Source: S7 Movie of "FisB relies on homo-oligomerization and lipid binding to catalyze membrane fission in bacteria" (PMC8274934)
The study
The authors ask how FisB, a protein needed for membrane fission during sporulation in Bacillus subtilis, reaches its site of action. Among the factors they test is the cell wall synthesis machinery, using the antibiotic fosfomycin to inhibit cell wall synthesis.

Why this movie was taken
It belongs to the cell wall experiments, in which GFP-Mbl and GFP-FisB were each filmed with and without the drug. Here B. subtilis cells (strain BDR2061) express GFP-Mbl, induced with xylose; Mbl is an actin-like protein associated with the cell wall synthesis machinery. Fosfomycin (50 µg/ml) was added 45 min before imaging and was also in the agarose pad. The single greyscale panel is GFP fluorescence by TIRF microscopy, which shows mainly the cell surface nearest the coverslip; bright signal is GFP-Mbl. Excitation 488 nm, exposure 50 ms, 1 frame per second, 20 frames. Scale bar 5 µm. A separate movie shows untreated cells.

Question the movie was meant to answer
How do the GFP-Mbl spots behave over time, including whether and how they change position, when cell wall synthesis is inhibited?

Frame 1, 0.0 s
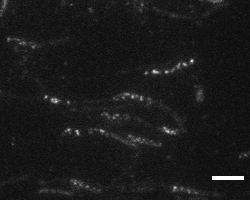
GFP-Mbl is still assembled into discrete patches at the cell surface after 45 min in fosfomycin, so blocking wall synthesis has not dispersed it. Bright spots, some slightly elongated, line the stretches of these rod-shaped, often chained cells that lie against the coverslip.

Mbl is a bacterial actin that forms short, membrane-bound filaments. In growing B. subtilis, other work shows that about a third of MreB and Mbl patches travel around the cell circumference, at about 55 nm/s in rich medium and roughly half that in poor medium (PMC5467245). The push comes from the associated enzymes, which insert new peptidoglycan strands, while the filaments orient the machinery; Mbl does not drive itself by treadmilling. Fosfomycin inhibits MurA, the first committed step in making peptidoglycan precursor, so it should starve those enzymes of substrate without targeting Mbl itself.

The test is therefore whether the patches still move. Untreated cells on their buffer pad, filmed for the same study, set the scale: their steadily moving patches go at only about 10-20 nm/s, which adds up to 0.2-0.4 µm over 19 s. A stalled patch should stay put, apart from small jitter. One frame cannot tell these apart. Several cells show only faint, diffuse signal, probably because they curve out of the thin TIRF layer or express less GFP-Mbl, so they need not have lost their filaments.

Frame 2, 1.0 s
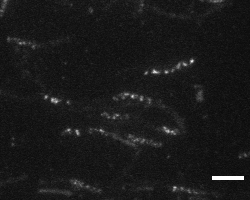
The GFP-Mbl patches hold their places over this second. In the brightest chain and in the curved cell below it, the same spots recur in the same order and spacing. This rules out fast free movement: a small protein diffusing in the membrane would typically spread several tenths of a micrometre in 1 s, blurring or rearranging the pattern. The patches therefore behave like stable assemblies, probably membrane-bound filaments. One elongated patch, midway along the brightest chain, lies obliquely, about 35-40° from the chain's long axis, and keeps that tilt. It is not a clean circumferential filament; it may be a slanted one or several short ones side by side.

This does not yet show that fosfomycin has stalled them. At the 10-20 nm/s of moving patches in the untreated cells, a patch would shift by far less than the optical resolution between these frames, so active and arrested machinery would look nearly alike. The dimmer patches vary slightly in brightness and outline, within what noise at a 50 ms exposure could produce, so I would not read assembly or disassembly into it.

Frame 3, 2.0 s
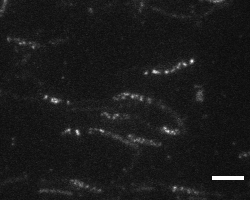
The GFP-Mbl assemblies remain anchored for a second interval. The end patches of the brightest chain, the row in the curved cell and the short cluster near its far end all keep their order and spacing. That persistence fits filaments held on the membrane, and there is no sign of net travel in any one direction. Over 2 s, however, motion at the untreated speed would add up to less than 0.05 µm, so this is consistent with stalled synthesis but not yet evidence for it.

The one place that looks different is mid-chain in the brightest cells, where the oblique patch looks like two knots and its dim neighbour is drawn out into a streak. The oblique patch may thus be several short filaments closer together than the microscope can separate. Small local jitter or photon noise could produce the change, so I would not call it directed movement.

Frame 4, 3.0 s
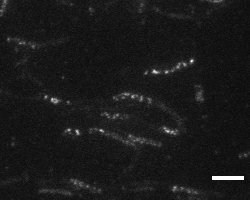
The GFP-Mbl assemblies are still held in place, with no patch travelling across or along its cell. In the brightest chain and the curved cell, the clear patches keep their positions and spacing, which fits filaments still bound to the membrane. At the untreated speed, motion summed over 3 s would be only 0.03-0.06 µm, below the smallest shift I could judge by eye, so the case for stalling is not yet made.

In the curved cell, the two patches nearest its faint stretch now read more clearly as short bars. The brighter one lies nearly across the long axis, at about 80°, while the one nearest the faint stretch is slanted, at roughly 50°. Filaments in growing B. subtilis also lie mostly crosswise with a wide spread of angles (PMC6355991), so this suggests that orientation is retained with precursor supply blocked, though noise affects such small shapes.

Mid-chain in the brightest cells, the dim streak seen at 2.0 s is patchier again, so its stretching was probably flicker. The oblique patch beside it still looks uneven, so whether it is one filament or several remains open.

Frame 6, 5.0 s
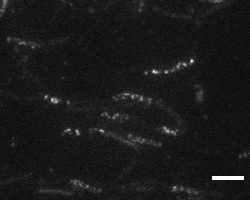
The GFP-Mbl filaments remain stationary, and the case that fosfomycin has stalled the wall-building machinery begins to build. In the brightest chain, the end patches and those between them stay in register with the cell and with one another, and none slides sideways across its cell or drops out of view. At the untreated speed of 10-20 nm/s a moving patch would have shifted only 0.05-0.1 µm, hard to judge one patch at a time. As a population the difference already shows: after 5 s about nine in ten patches are still found within about 0.1 µm of their starting place, against about six in ten in the untreated cells. The simplest reading is that enzymes starved of precursor no longer push the filaments, though slow movers could still escape notice.

In the curved cell, the bar nearest the faint stretch looks dimmer and broken, while its brighter neighbour stays put and keeps its crosswise orientation. The first may be several short filaments, but noise is enough to explain the change, so it is not evidence of disassembly.

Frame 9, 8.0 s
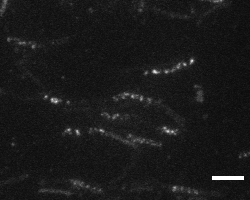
The Mbl filaments are still parked on the membrane, and the time elapsed now makes this hard to reconcile with the movement seen in untreated cells. Over 8 s a moving patch there covers about 0.1-0.15 µm, and fewer than half of the patches are still found at their starting places. Here about nine in ten are. The patches in the brightest chain and the crosswise bar in the curved cell keep their positions, and I see no clear patch entering or leaving from a cell's side. Precursor shortage has probably stopped the synthases that push the filaments, while leaving the filaments assembled. Because the untreated cells still show moving patches on a buffer pad, the pad alone does not explain the arrest, although the drug's general effect on growth could contribute.

The bar that looked broken at 5.0 s persists in place, with its outline changing from frame to frame, which supports flicker rather than disassembly.

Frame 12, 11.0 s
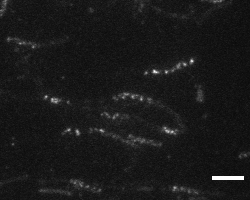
The Mbl filaments are still arrested, and this bears on what normally drives them. After 11 s, moving patches in the untreated cells have covered about 0.1-0.2 µm, and only about a third of the patches there are still found in place. Yet here the patches of the brightest chain, the row in the curved cell and the short cluster near its far end keep their positions and order. If Mbl moved itself by treadmilling, starving the synthases of precursor should not hold it still. With the untreated cells moving, the immobility favours motion powered by peptidoglycan insertion, in line with the halt of the related MreB under other wall-synthesis inhibitors (PMC5854468).

Patch shapes still fluctuate without net displacement. In the curved cell, the bar next to the faint stretch looks whole at times and compact now, and two spots in the cell at the field's edge seem to merge. Noise or small local jitter explains both, so I see no filament turnover or restart of transport.

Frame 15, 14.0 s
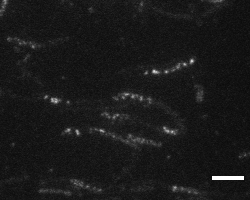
The Mbl filaments remain arrested, with no sign of transport restarting. By 14 s, moving patches in the untreated cells have covered about 0.15-0.3 µm, and only about a quarter of the patches there are still found at their starting places. Here the brightest chain, the row in the curved cell and the short cluster near its far end keep the same patches in the same order, and no distinct patch appears in the faint stretch between the last two. Lasting arrest without dispersal suggests that precursor starvation removes the push from the synthases but leaves the filaments bound to the membrane.

The two spots that seemed to merge in the cell at the field's edge are separate again, so that change was reversible and fits noise or local jitter, not filament fusion. In the curved cell, the brighter bar stays nearly crosswise and the one beside the faint stretch stays slanted, which supports retained orientation without travel.

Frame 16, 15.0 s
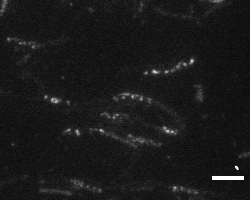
The Mbl filaments stay arrested through this second, with no sign of renewed transport. The short cluster near the far end of the curved cell keeps its row of knots in the same order and spacing, and the patches of the brightest chain also hold position. The cluster's knots look slightly better separated, but none has travelled, so this fits flicker within a fixed group of filaments. Each still frame makes a brief pause between runs a less likely explanation than sustained loss of the push from wall synthesis.

The intense short streak that appears outside any visible cell is probably a cosmic-ray hit on the camera: it arises at full brightness within one frame and has sharper edges than any patch. It should not be counted as a newly assembled filament. The dimmer spots in the cell at the field's edge vary in brightness without clear displacement, again giving no evidence of filament turnover.

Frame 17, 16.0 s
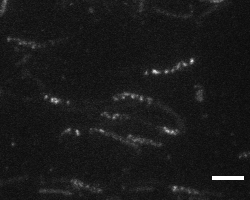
The Mbl filaments stay arrested at 16 s. The brightest chain and the curved cell keep their patches in register, at a time when moving patches in the untreated cells have covered about 0.15-0.3 µm. In the short cluster near the curved cell's far end, the knots blend into a more continuous zigzag but keep their order and place. Their clearer separation a second earlier was therefore flicker within a fixed group, not filaments moving apart.

The intense streak outside the cells has vanished completely within one frame, which supports a camera hit and not a filament assembly.

The short, faint cell beyond the curved cell's bend has mottled GFP-Mbl with no separate patch that I can resolve. Its grain flickers from one frame to the next, but the coarse mottling recurs in the same places, so the signal is noisy, not rearranging. It may hold crowded or weakly assembled Mbl or sit higher in the TIRF layer. It adds only weak support for arrest.

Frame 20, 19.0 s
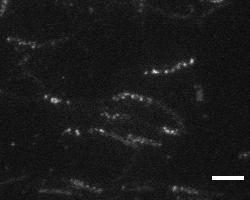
The Mbl filaments stay arrested to the end of the movie. Over 19 s, moving patches in the untreated cells cover about 0.2-0.4 µm, and by then only about a quarter of the patches there are still found at their starting places. Here nearly nine in ten are, and the brightest chain, the row in the curved cell and the knots near its far end still hold the arrangement seen from the start. Patches that can be followed end a median of 0.03 µm from where they began, which leaves little room for slow creep. This fits synthases starved of precursor no longer pushing filaments that remain assembled and membrane-bound. With movement in the untreated cells, fosfomycin is the likely cause, though the movie does not report wall synthesis directly.

In the cell at the field's edge, one of the two dim spots looks faded while its neighbour stays compact and in place. That spot has dimmed slightly over the whole movie, by more than cells lose on average, which a small change in depth, bleaching or loss of some Mbl could all explain. It does not show that a filament disassembled.

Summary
Mbl is a bacterial actin that forms short filaments on the inner face of the membrane, where they orient the wall-building machinery. Other work shows that peptidoglycan insertion by the associated synthases pushes about a third of the MreB and Mbl patches around the cell circumference, at about 55 nm/s in rich medium and more slowly in poor medium (PMC5467245). Fosfomycin blocks MurA, cutting off precursor supply without targeting Mbl. In the untreated movie of this study, steadily moving patches go at about 10-20 nm/s, so that is the speed to compare with.

After 45 min in the drug, GFP-Mbl is still assembled into discrete patches at 0 s. Over the first 3 s they hold position, which excludes free diffusion but not slow transport. From about 5 to 8 s the comparison with untreated cells begins to tell: by 7 s about nine in ten patches are still found at their starting places, against fewer than half without drug. The same arrangement persists to 19 s, by when untreated moving patches would have covered 0.2-0.4 µm. Dim patches fluctuate in brightness and outline without net displacement. The simplest reading is that starved synthases no longer push filaments that remain bound to the membrane.

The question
With wall synthesis inhibited, GFP-Mbl spots stay essentially immobile: they flicker and perhaps jitter locally, but show no consistent directed movement across or along the cells. Patches that can be followed end a median of about 0.03 µm from where they began, against about 0.1 µm in untreated cells, where about a third move steadily. The movie answers this clearly for the bright, resolvable patches. The comparison of 0 s with 8 s and 19 s shows it best, while frames up to 3 s are too early to separate slow transport from arrest. The answer is only partial for dim or crowded cells, where individual patches cannot be followed. The untreated movie does show movement, so fosfomycin is the likely cause, although each condition is represented here by one field of cells.

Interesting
1. Some stalled patches remain as short bars, notably in the curved cell, where one lies nearly across the cell; others are oblique. Filament alignment may therefore not need ongoing synthesis, perhaps because filaments sense membrane curvature, as shown for stationary filaments of the related MreB in protoplasts confined to a rod-like shape (PMC5854468). Confidence is moderate, since the bars are near the resolution limit. Measuring filament angles by super-resolution, with and without drug, would test it.

2. The main patches neither disappear nor are clearly replaced over 19 s, and cells lose only about 4% of their signal. Arrested filaments may exchange subunits slowly, but near-constant brightness could hide turnover, so confidence is low. FRAP or single-molecule lifetimes in treated and untreated cells would distinguish these.

3. GFP-Mbl differs between cells and along chains: some stretches carry bright patches, while others, including a short cell beyond the curved cell's bend, are faint or mottled. This could reflect uneven xylose induction, differing assembly or drug response, or simply distance from the coverslip. I am confident of the difference but not its cause. Adding a membrane dye and epifluorescence, with native-level expression, would separate these.

